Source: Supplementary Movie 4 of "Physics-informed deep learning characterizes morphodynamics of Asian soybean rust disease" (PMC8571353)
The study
The authors image the soybean rust fungus Phakopsora pachyrhizi in vitro, in a control solution or in several fungicides, and use deep learning and simple physical models to describe how the shape of each fungus (spore and germ tube) changes over time.

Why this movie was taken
It is one of a small set of time-lapse recordings, one per compound, made to follow individual fungi and to complement large sets of fixed, stained snapshots. Here spores are in Compound C (benzovindiflupyr) at 0.041 mg/L; the label in the frame reads "Solatenol 0.04 ppm". Single panel, unstained greyscale images with no fluorescent marker, showing whole fungi. JuLI Stage recorder, 10x magnification, 20 °C. One frame every 3 min; the printed clock runs from 0 to 16 h, and the supplement gives imaging as 60 min after mixing with the compound, so clock zero is probably about that time. Scale bar 250 µm.

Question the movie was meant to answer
How do the shape and size of individual fungi change over time in this concentration of the compound, and how much do individuals differ?

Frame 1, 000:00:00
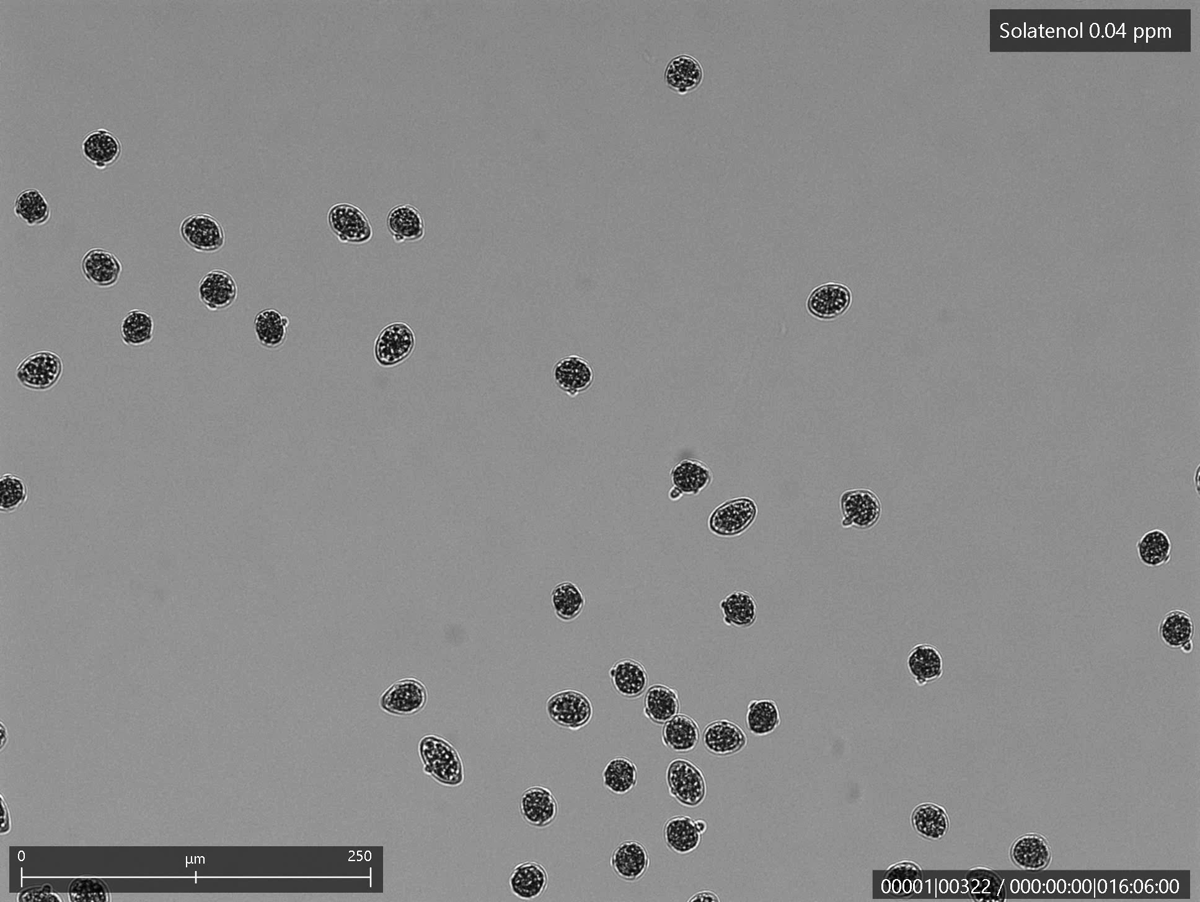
These are urediniospores, the dispersal cells of soybean rust, and most are still at or just before germination, about an hour after wetting if the clock starts where the supplement suggests. Each is a walled, dikaryotic cell roughly 25-35 µm long, rounded or oval, and packed with refractile granules that are probably largely lipid droplets.

In this species, a hydrated spore normally softens a germ pore and pushes out a germ tube. The tube extends at its tip, fed by spore reserves, while the cytoplasm moves forward into it. On a leaf it soon forms an appressorium and pierces the epidermis directly. Mitochondria supply much of the ATP for this by oxidising stored lipid. Benzovindiflupyr blocks succinate dehydrogenase (complex II), linking the TCA cycle to the respiratory chain, so the movie tests how far germination can go when that supply is restricted at a low dose.

The spores already differ: many have smooth outlines, several show low bumps at the wall, and a few carry a distinct knob up to about 10 µm long, probably a germ tube just emerging. The smallest bumps could instead be swollen germ pores. The granular contents still fill the spore bodies, so there is no sign yet that reserves have been moved or spent.

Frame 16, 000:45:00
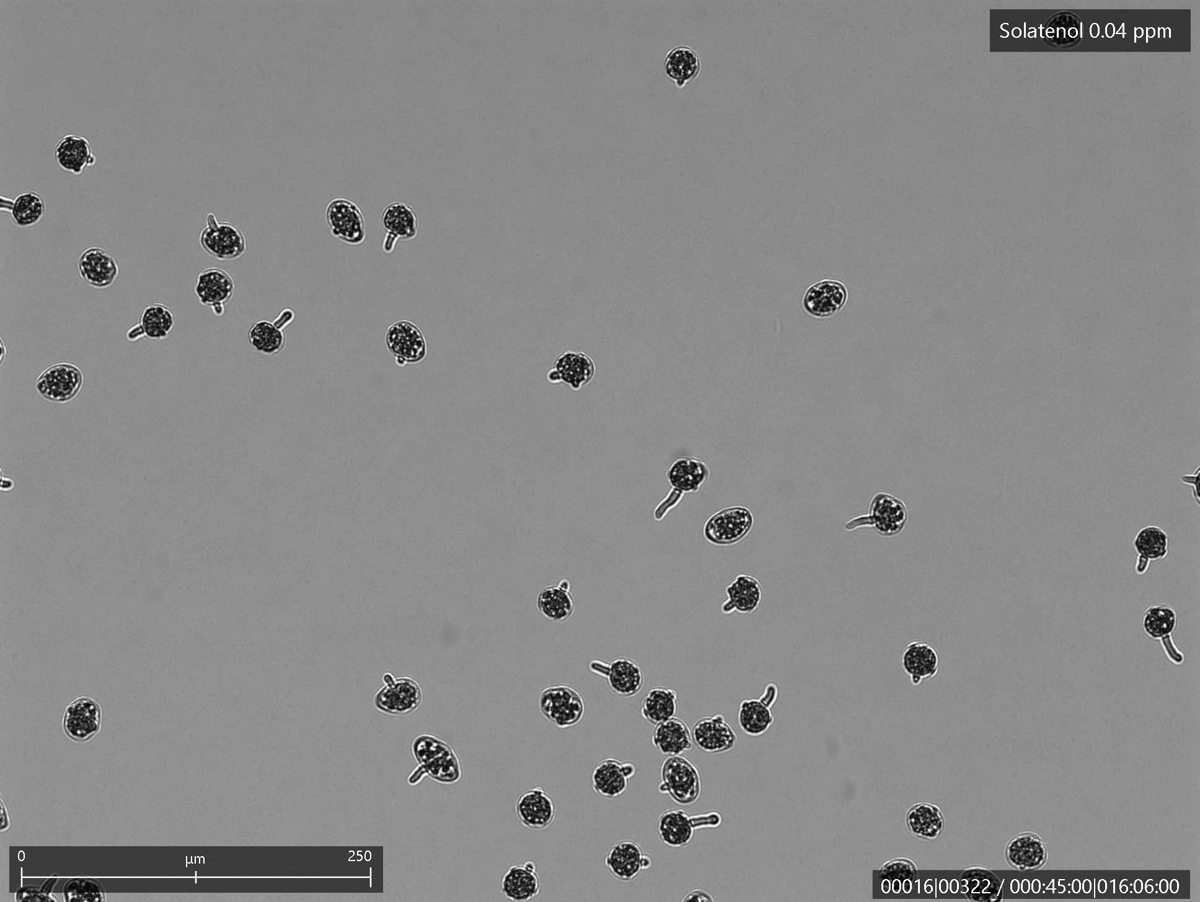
Germination is now under way in most spores, so this dose of benzovindiflupyr has not blocked germ tube emergence. Several early knobs have extended into narrow germ tubes of about 20-25 µm. The longest gained roughly 15-20 µm in 45 min, or about 0.4 µm/min, which supports reading the larger knobs as emerging tubes. Their nearly constant width fits tip growth, with turgor stretching new wall delivered by vesicles at the apex. Residual complex II activity, other electron inputs to the respiratory chain or existing ATP could be paying for this; without a control here, slowing cannot be judged.

Onset is staggered: some smooth-looking spores produced a tube only after 15-30 min, while several ovals remain closed. Some spores carry several bumps but lengthen only one, probably because many germ pores swell before one site dominates growth. The spore bodies remain granular, so most visible reserves have yet to move.

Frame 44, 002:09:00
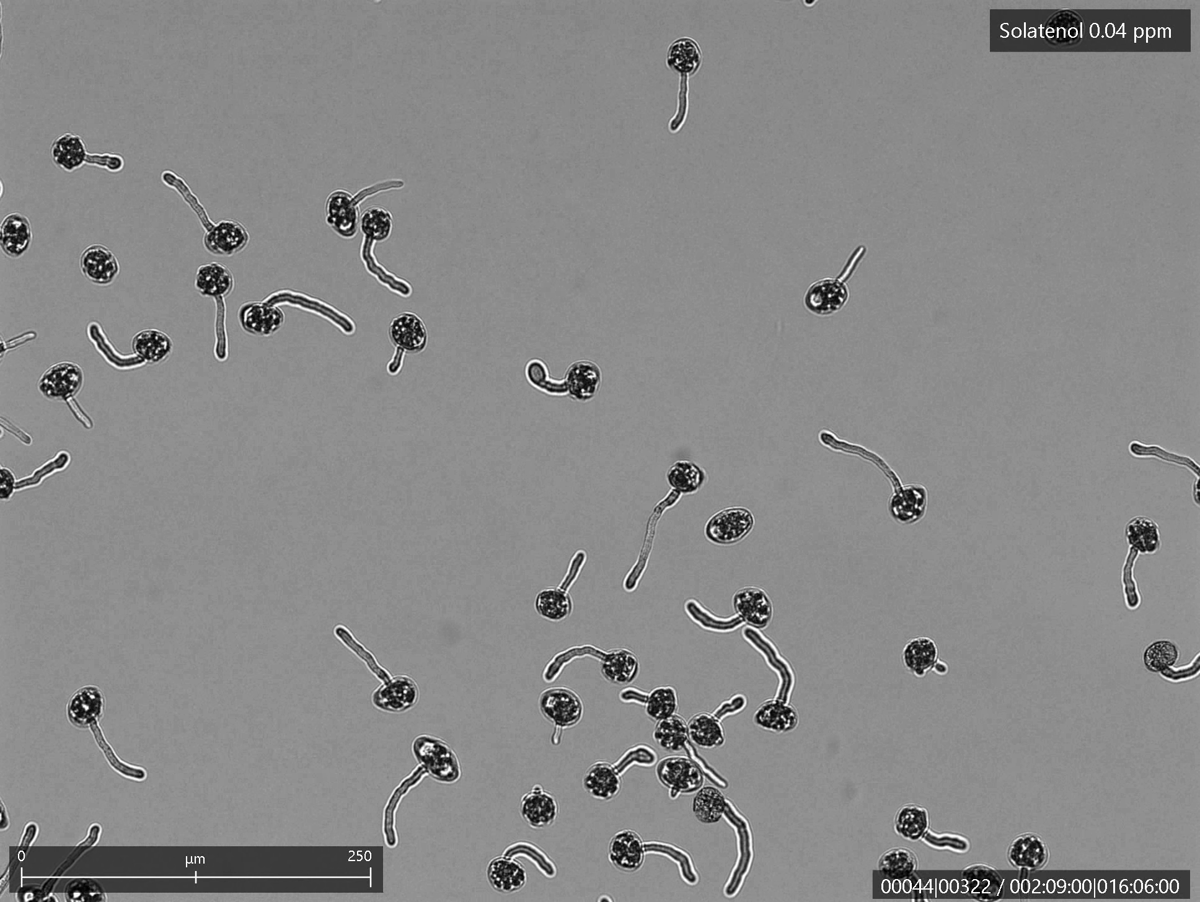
Most spores have moved into sustained germ tube extension, so this dose of benzovindiflupyr still leaves enough energy for polarised growth. The longest tubes now reach about 75-85 µm and advanced fairly steadily at roughly 0.6-0.7 µm/min, faster than the initial emergence. Tube width barely changes while many tubes bend, which fits continued wall delivery at a tip whose growth axis wanders. Some spore bodies shift or turn, probably pushed by their own tubes.

Reserves are now visibly moving: two long-tubed spores have lost their coarse granules and turned pale, probably as lipid-rich cytoplasm flowed forward. Others show large clear inclusions, perhaps vacuoles filling the space or fused lipid droplets.

Individual differences have widened. Several ovals opened only after 1.2-1.9 h, a few spores remain closed or bear only knobs. One curled tube ends in a rounded swelling, possibly appressorium-like, though a tip bending out of the focal plane could look the same.

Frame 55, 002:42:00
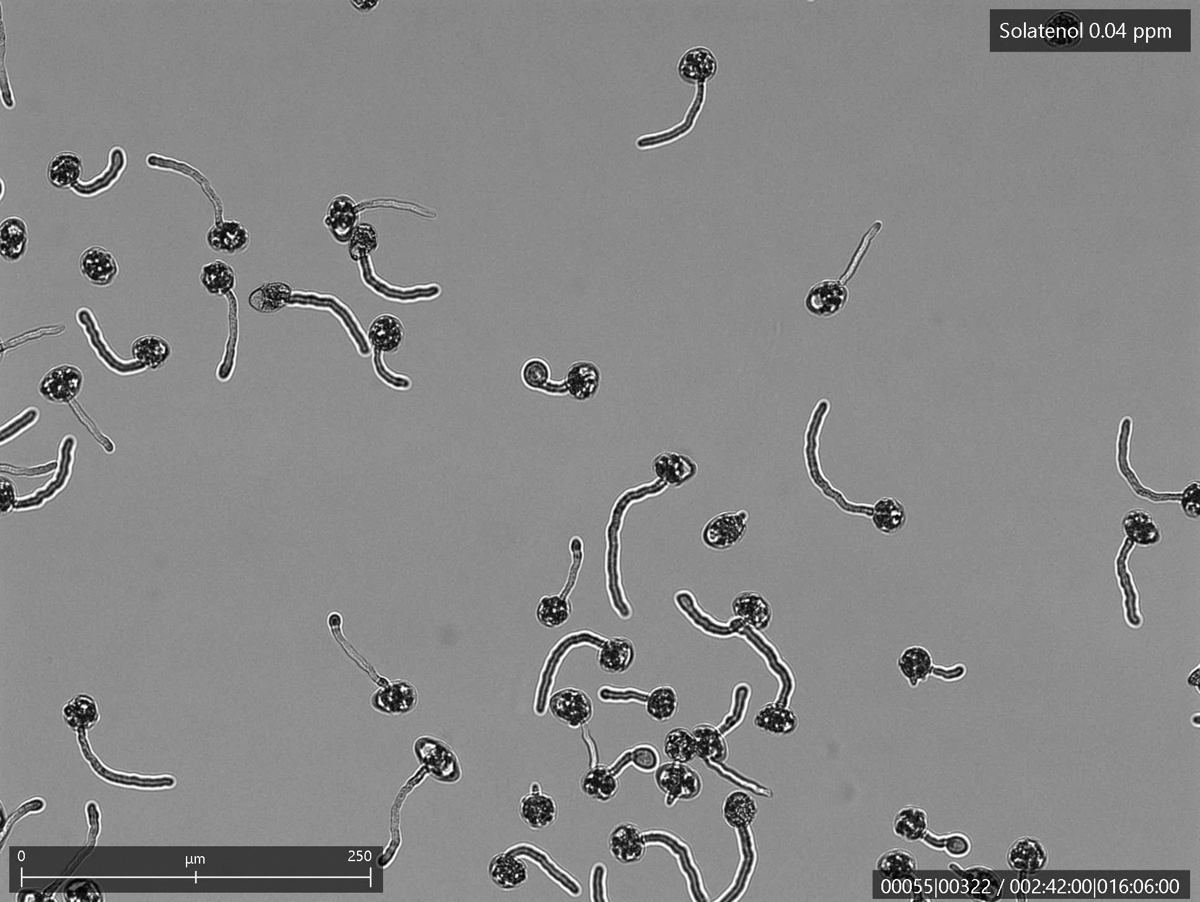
Individual fungi are now splitting between continued extension and early appressorium formation, so this benzovindiflupyr dose has not stopped the first steps of differentiation. The swelling on the curled tube has stayed in place as a sharply bounded, rounded body about 15-20 µm across, making the earlier out-of-focus explanation less likely. At least two other short tubes have stopped advancing much and ballooned at the tip. This fits a switch from apical to more even wall expansion, probably triggered by surface contact, though no septum or melanised wall is visible.

The longest tubes still gain about 0.6 µm/min, to roughly 100-110 µm, with no obvious slowdown. One of their spores became pale and largely cleared, with a large clear compartment at the end away from the tube, as expected if reserves flow forward while vacuole replaces them.

Elsewhere, an oval spore put out its first knob near the end, other knobs barely grew, and a few spores remain closed.

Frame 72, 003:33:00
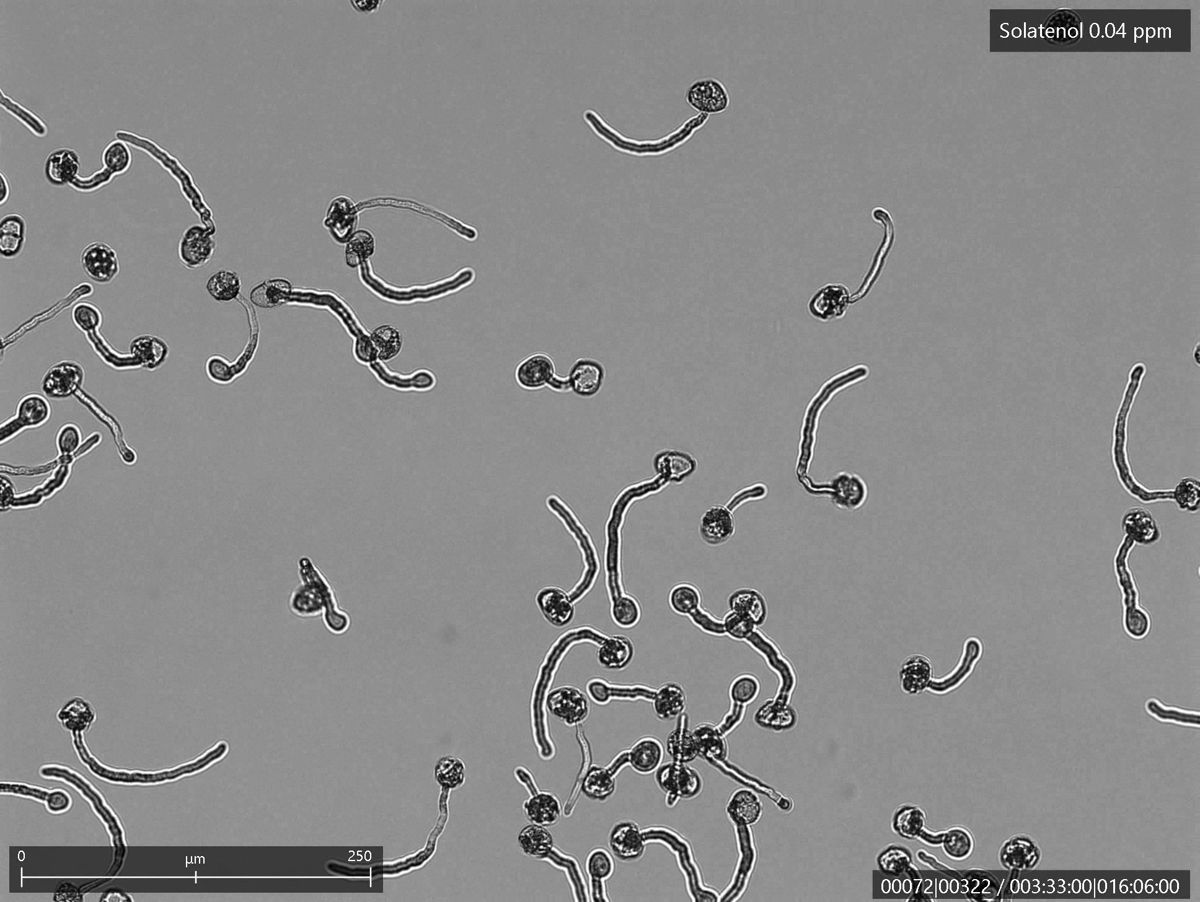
Appressorium formation has become the common response: about a dozen tubes now end in rounded swellings, so this benzovindiflupyr dose still permits differentiation. The order is clearest in a long central tube, which stops at about 110-120 µm and then balloons in place over roughly half an hour. Others swell on tubes only a few tens of micrometres long, so length alone does not set the switch; surface contact is a likely cue.

The early curled fungus shows where the reserves go. Its swelling enlarges to about 25 µm and fills with dark granules while its spore turns clear, probably as cytoplasm and lipid move forward and vacuole takes their place. I cannot resolve a septum.

Several other tubes still extend at about 0.6-0.8 µm/min, and the late oval has made a tube of roughly 35 µm, while at least one spore remains closed. Two tubes abruptly reveal extra, kinked length, probably because upright portions toppled into the focal plane rather than grew suddenly.

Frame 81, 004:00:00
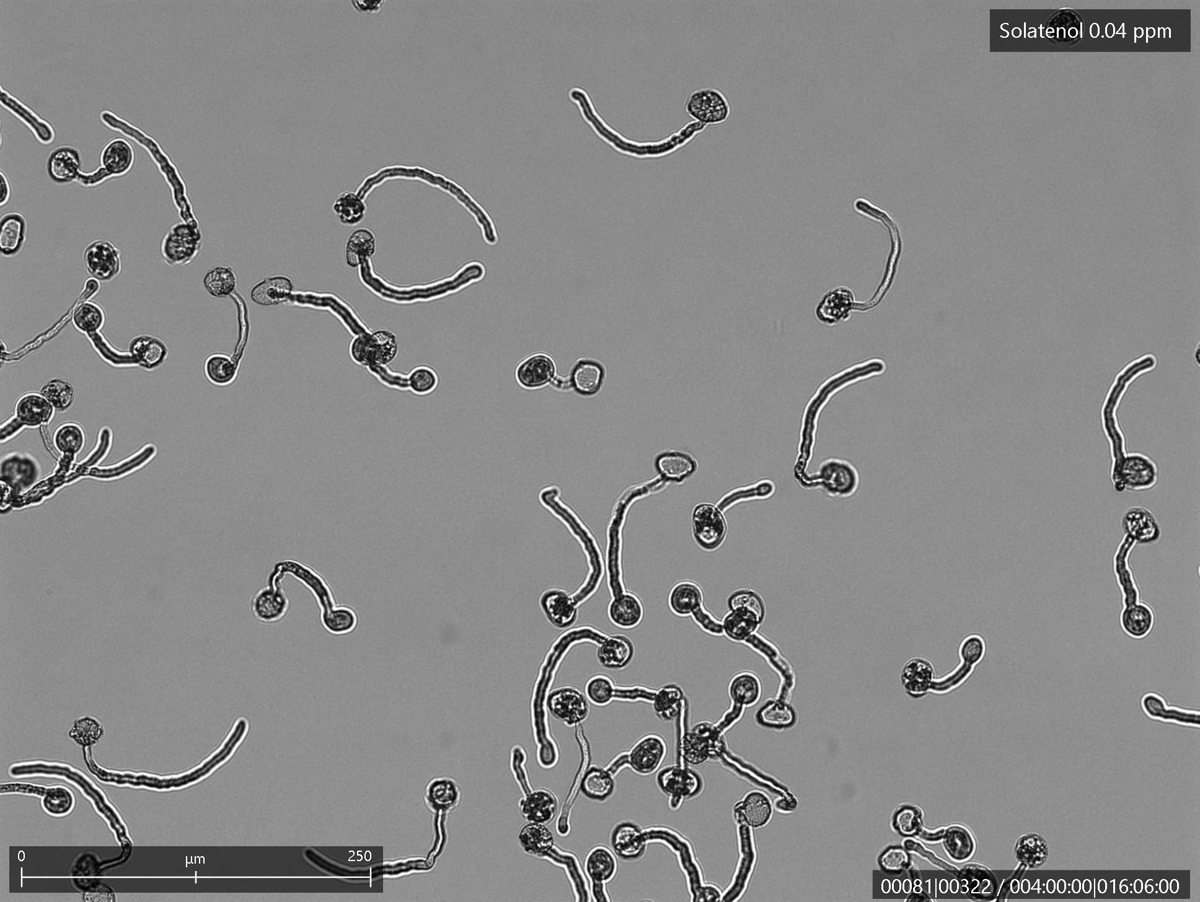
Many germ tubes are now loading their appressoria, so this benzovindiflupyr dose still permits transport after the tip has swollen. Several swellings that were pale half an hour ago become rounder and fill with dark granules, while their spores turn into clear shells. In the early curled fungus the short connecting tube is also emptying and turning pale, as expected if cytoplasm collects in the appressorium and vacuole fills the space behind it. A septum would hold it there, but I cannot resolve one.

New swellings still form: one short tube that was uniform in width balloons within about 15 min. In another fungus the spore swings away and exposes its arched tube while the swollen tip stays put, which suggests the tip is stuck to the substrate and the spore is not.

Others remain in growth mode. One long tube gains about 20 µm (0.7 µm/min), while several barely advance, possibly before swelling. At least one granular spore is still closed.

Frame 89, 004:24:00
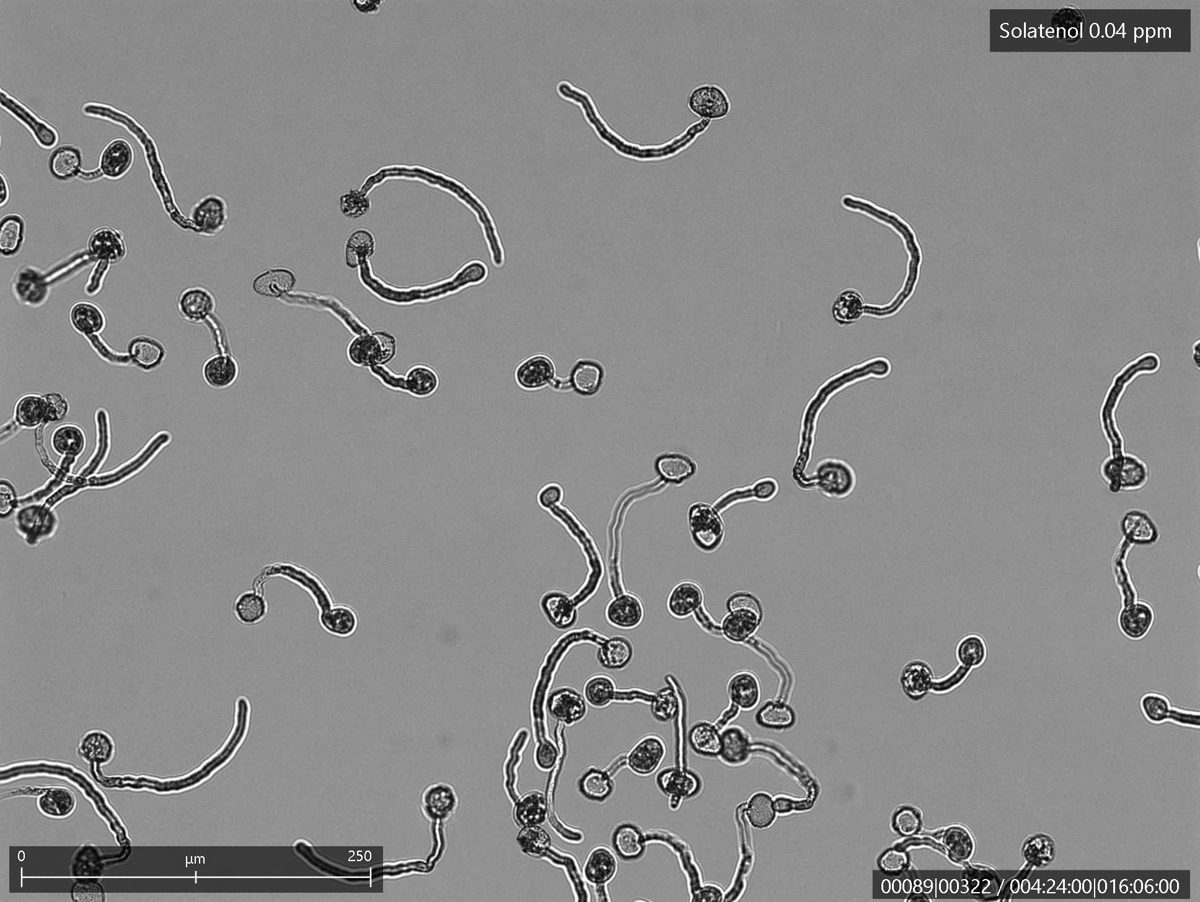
Several germ tubes are now emptying along much of their length, so at this dose cytoplasm still gathers in the appressorium after the spore has cleared. In the long central fungus the paleness starts at the spore end and, between about 4:03 and 4:24, crosses some 60 µm of the roughly 110 µm tube, leaving only the last 20-25 µm beside the swelling partly dark. That averages about 3 µm/min, several times faster than tube growth, so it is bulk movement of contents, probably pushed forward by an enlarging vacuole. The tube wall keeps its shape. Two more tubes empty similarly, while the arched one has cleared only next to its spore.

Other fungi are a step behind: a short one clears its spore as its appressorium darkens, and several tips have just begun to swell, including one beside a long-emptied spore. A few tubes still extend at about 0.4-0.7 µm/min.

One round, granular spore is still closed. A stub of about 25 µm that appears against it within minutes is the end of a neighbour's tube: that tip holds its place within a few micrometres while the rest of the tube, with its own spore, swings up out of the focal plane. The tip has probably already stuck to the substrate.

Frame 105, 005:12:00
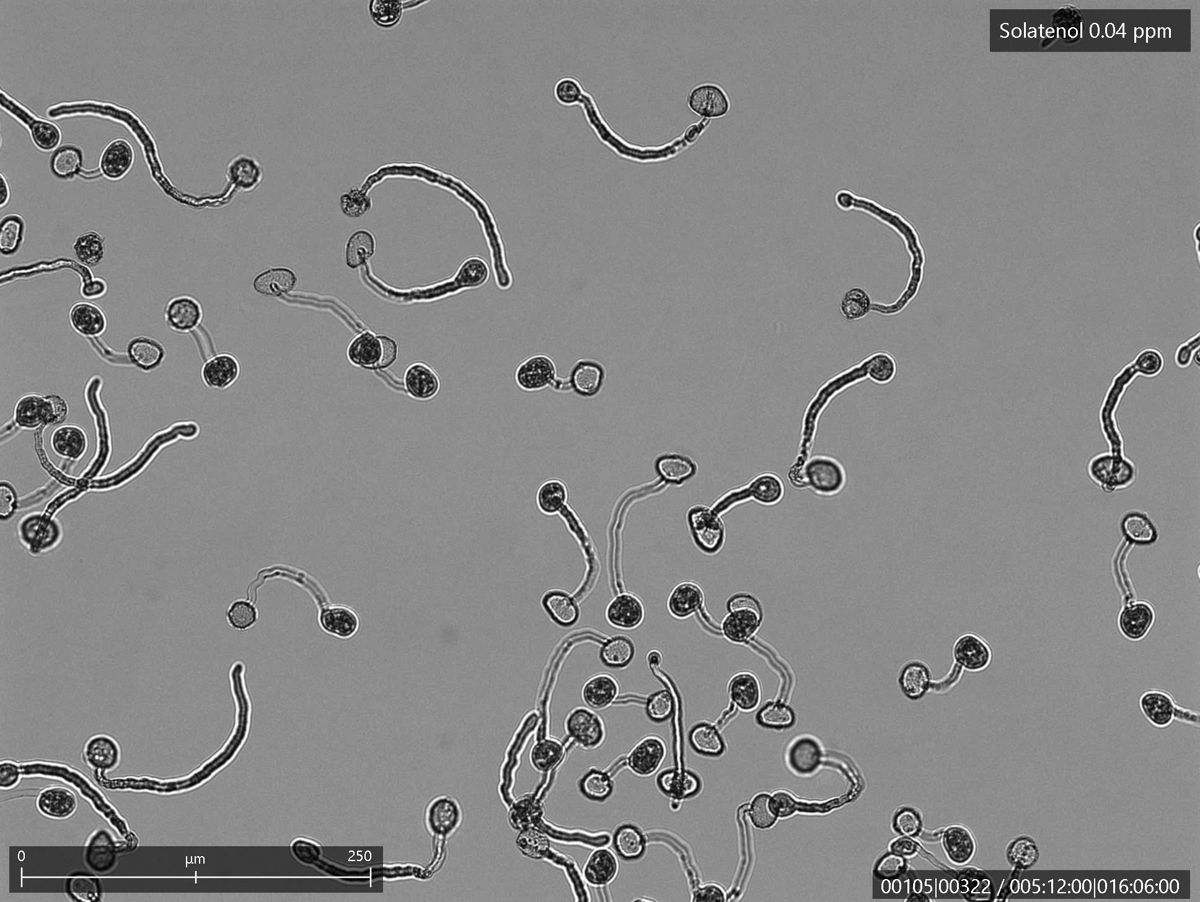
Appressorium formation is now spreading to the long-tubed fungi, while the earlier starters finish transferring their contents, so this benzovindiflupyr dose delays neither step enough to stop it. Several tips that were narrow or barely widened have ballooned, including a tube of about 120 µm. The arched tube, previously clear only beside its spore, empties progressively and is pale up to its swelling by about 5:03: roughly 40 µm in the last half hour, still two to three times faster than tip growth and probably driven by vacuole expansion. One short tube is patchy at 4:45 and evenly pale by about 5:00; another only starts to pale at 5:12, after its spore has cleared. Older appressoria keep their dark contents beside empty tubes, as a septum would allow, though none is resolved.

A few tubes still extend without swelling, now at about 0.4-0.55 µm/min. That is slower than before, perhaps from shrinking reserves or energy limitation, but the sample is small.

The tube that lay against the closed, rough-walled spore now slides clear of it, its stuck tip beginning to widen beside the spore. The spore shows no tube of its own and has not yet germinated.

